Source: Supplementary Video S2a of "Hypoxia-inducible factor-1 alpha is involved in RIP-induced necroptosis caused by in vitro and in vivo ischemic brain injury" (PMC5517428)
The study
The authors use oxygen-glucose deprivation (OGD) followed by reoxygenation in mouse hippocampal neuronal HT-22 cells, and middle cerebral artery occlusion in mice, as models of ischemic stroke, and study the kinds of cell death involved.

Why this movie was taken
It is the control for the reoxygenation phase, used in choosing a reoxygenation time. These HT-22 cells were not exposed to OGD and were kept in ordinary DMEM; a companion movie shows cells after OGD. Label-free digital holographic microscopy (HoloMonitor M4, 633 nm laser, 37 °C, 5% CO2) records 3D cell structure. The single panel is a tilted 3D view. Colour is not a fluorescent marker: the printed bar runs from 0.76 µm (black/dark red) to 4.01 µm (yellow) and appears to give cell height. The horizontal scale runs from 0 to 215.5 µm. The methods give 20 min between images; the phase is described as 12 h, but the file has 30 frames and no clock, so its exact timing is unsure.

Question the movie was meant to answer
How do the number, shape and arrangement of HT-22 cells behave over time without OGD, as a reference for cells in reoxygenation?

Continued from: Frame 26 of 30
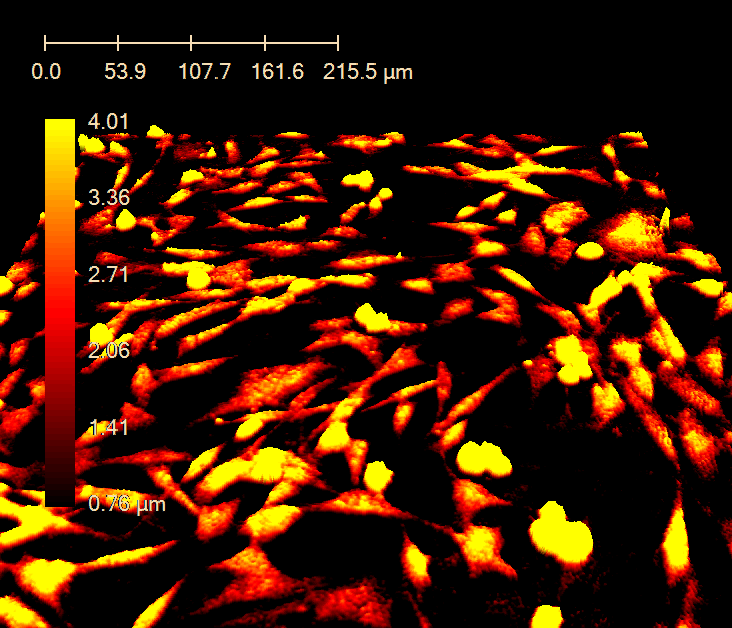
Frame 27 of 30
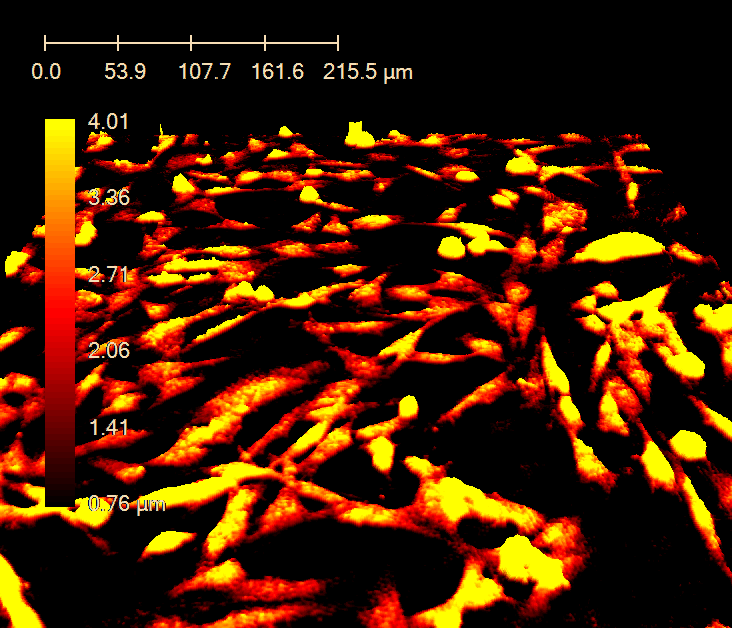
The near-flank HT-22 cells are re-adhering after rounding, which weakens the suggestion that the three-lobed mass was poorly attached and damaged. A tall, lumpy core and a thick ridge now lie about a cell length nearer the viewer than the three-lobed mass and the equal-halved body did, with the same spacing, so they are probably those groups displaced together, perhaps pulled by the foreground strand that the ridge has joined. Low, spread cells lie beside the core, as daughters or neighbours rebuilding integrin contacts would look, and the lobed body behind them has given way to a file of tapered cells. Nearer the centre, the other two-lobed candidate has been replaced by low spindles. Several lobed bodies giving way to attached cells favours completed cytokinesis, although incoming neighbours prevent counting daughters.

Rounding has started elsewhere. Toward the far flank, a broad, grainy cell that had stayed in that area for several frames has probably drawn up into an unusually large, smooth dome, by cortical contraction or mitotic entry, although several cells could be merged in it. Another smooth sphere has appeared along the same flank. Asynchronous rounding, without general collapse, fits a proliferating culture.

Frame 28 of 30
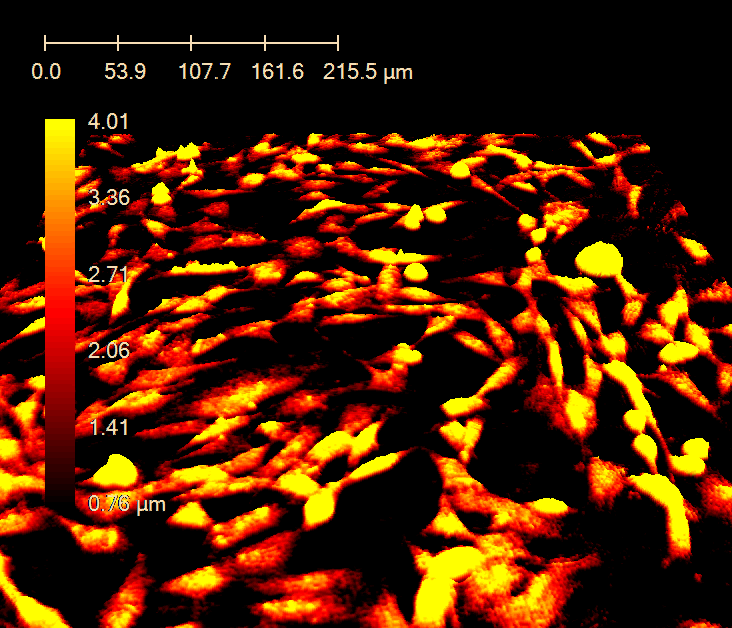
The near-flank HT-22 cells are continuing to re-adhere. The thick ridge on the foreground strand has given way to a lower, tapered sheet of attached cells, and broad, grainy cells now spread beside a tall, curved body where the lumpy core was. Cells this low and wide probably have new integrin contacts and protruding actin edges, which further weakens the idea of damage there. One cell at the far end of the file now seems to have a thin skirt around its thick body, as a spreading cell would.

Toward the far flank, the broad dome has probably drawn in to a compact, smooth, near-spherical body, which fits one cell rounding better than several merged cells. An attached process touches its base but may belong to a neighbour, so mitosis remains unproven.

The long foreground strand has broken into shorter cells, with a new tall, rounded one beside it. The bare central foreground has widened while cells behind look closely packed, so migration redistributes cells unevenly, without general collapse.

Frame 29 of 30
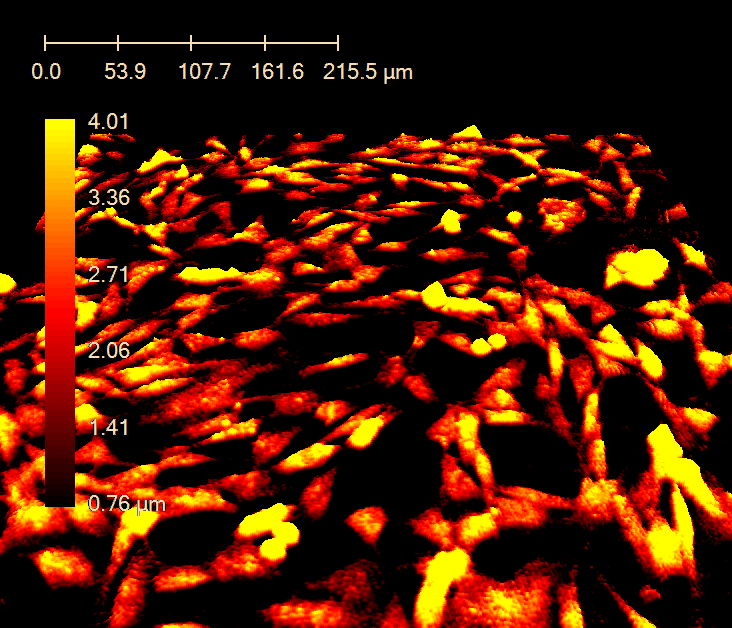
The HT-22 cells on the near flank are relinking into an open mesh, with attached spindles and low, spread cells now bordering bare patches end to end. The file of compact bodies there has given way to slender cells, and the curved, tall cell to a thick, branched group. Myosin-driven retraction and new protrusions probably rebuilt these contacts, although crowding could also have raised the branched group.

Toward the far flank, the near-spherical body is now broader and angular, with a cornered edge. Respreading or division would fit, but so would a neighbour joining it, so its identity as a single rounding cell is less secure. Nearer the centre, two small, equal, touching spheres have appeared, a late-cytokinesis candidate without a visible parent. A lobed cluster has also formed in the foreground; its cells could be dividing or contracted neighbours.

Fewer isolated spheres remain farther back, where spindles dominate, so rounding again looks mostly reversible, without general collapse.

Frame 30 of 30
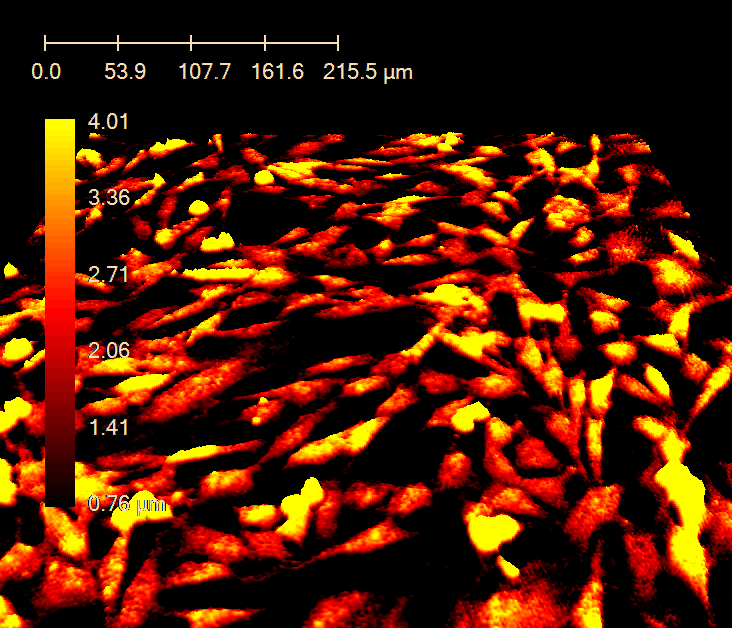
The HT-22 cells are again trading contacts for spreading. On the near flank, the mesh has opened into separate cells: its grainy junction cell has apparently been replaced by a broad, low one, and polygonal cells now occupy part of the bare patch it enclosed. Actin-driven protrusion with new integrin adhesion probably filled that space. The thick branched group has instead merged into a taller, continuous ridge, by crowding or contraction.

Where the two small, touching spheres lay, a tall cell with tapered processes now sits, which fits daughters respreading, though neighbours could have joined. The angular far-flank body is gone without a visible remnant. A broad cell with a thick middle and thin, grainy edges lies close by, as respreading would leave, but it could be a neighbour. New spheres and two-lobed bodies have appeared farther back and near the centre, so rounding continues.

Across the movie, the unstressed culture stays attached and mobile, forming temporary alignments and probably dividing. Cells now cover about 40% of the view, roughly twice the opening 20%, with most of the gain in the last two thirds. There is no general collapse, although migration prevents assigning the gain to division alone and isolated deaths could be missed.

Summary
HT-22 cells hold the substrate through adhesions that they repeatedly make and release, probably with actin-driven protrusion and myosin contraction, and this lets them crawl, touch, align and round. The file has no clock: 20 min steps give about 9.7 h, and 12 h would mean about 25 min steps. Successive frames resemble each other less than in the paper's 16 h control, whose 48 frames fit 20 min steps (correlation 0.25 against 0.40), so the steps are probably longer or uneven, or these cells move more.

At frame 1 the culture was sparse, with spindle-shaped and polygonal cells. By frames 8–9 spindles had formed a parallel array, which partly broke up by frame 11. Cell coverage stayed near 20% of the view until about frame 10 (dipping to 18% in frame 4), then rose to about 27% at frame 20, 32% at frame 26 and 39% at frame 30. Rounding followed by lobing and respreading recurred. The best division candidates are the touching pair in frames 19–20 and the spheres that became two-lobed nearly in place in frames 22–23 and 24–26. Near-flank cells rounded together in frame 24, and by frames 26–28 many had become lobed or re-attached. Division probably contributed to the denser culture, alongside spreading and immigration.

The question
The movie answers this partly. Without OGD, the HT-22 population about doubles the substrate it covers, and this holds at several height thresholds and after allowing for the tilted view. Covered area is not a cell count, and migration across the field's edges prevents a division rate. Shape is clearer: spindle-shaped and polygonal cells dominate throughout, while rounded cells usually give way to attached ones (frames 9–11, 24–28). Tall material is 19–33% of the covered view, with no lasting rise. Arrangement shifts from scattered cells and short strands to crowded sheets with changing contacts. There is no general collapse, but isolated deaths could be missed.

The companion movie after OGD looks different: it opens with mostly tall, compact cells (about two thirds of the covered view), which flatten to about a tenth as coverage rises from 13% to 20%, and its cells hardly move between frames (correlation 0.88). Its height scale differs slightly, so these numbers are only a guide. Constant crawling and repeated rounding are therefore the strongest marks of the unstressed state here.

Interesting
1. One tall, compact cell kept nearly the same place from about frame 4 or 5 to 19 while its neighbours crawled, then became a sphere at frame 20. In frames 22–23 an elongated two-lobed body and then two bodies of about half its tall area lay near the site. It might be a strongly anchored or pre-mitotic cell. I am fairly sure of the long stay, and unsure that it divided. Shorter intervals with a cell-cycle reporter and a paxillin label would test this.

2. Several near-flank cells rounded within one interval at frame 24. Locally synchronised mitosis, perhaps among sister cells, or a shared adhesion change could explain it; chance is also possible. Interphase cells also round actively after partial loss of adhesion, much as mitotic cells do [PMC10165398], so shape alone cannot decide. My confidence in coordination is low. Lineage tracking with labelled histone, plus a test for spatial clustering of divisions, would separate these.

3. Parallel cells fill a broader area in frames 26 and 30, but the measured degree of local alignment does not rise over this movie. In the longer control, overall alignment does rise late, as the cells become crowded. Crowding may therefore stabilise contact guidance only at higher density. My confidence is low, because the tilted view itself makes cells look parallel. Orientation order from flat images at several seeding densities, with and without myosin inhibition, would test it.

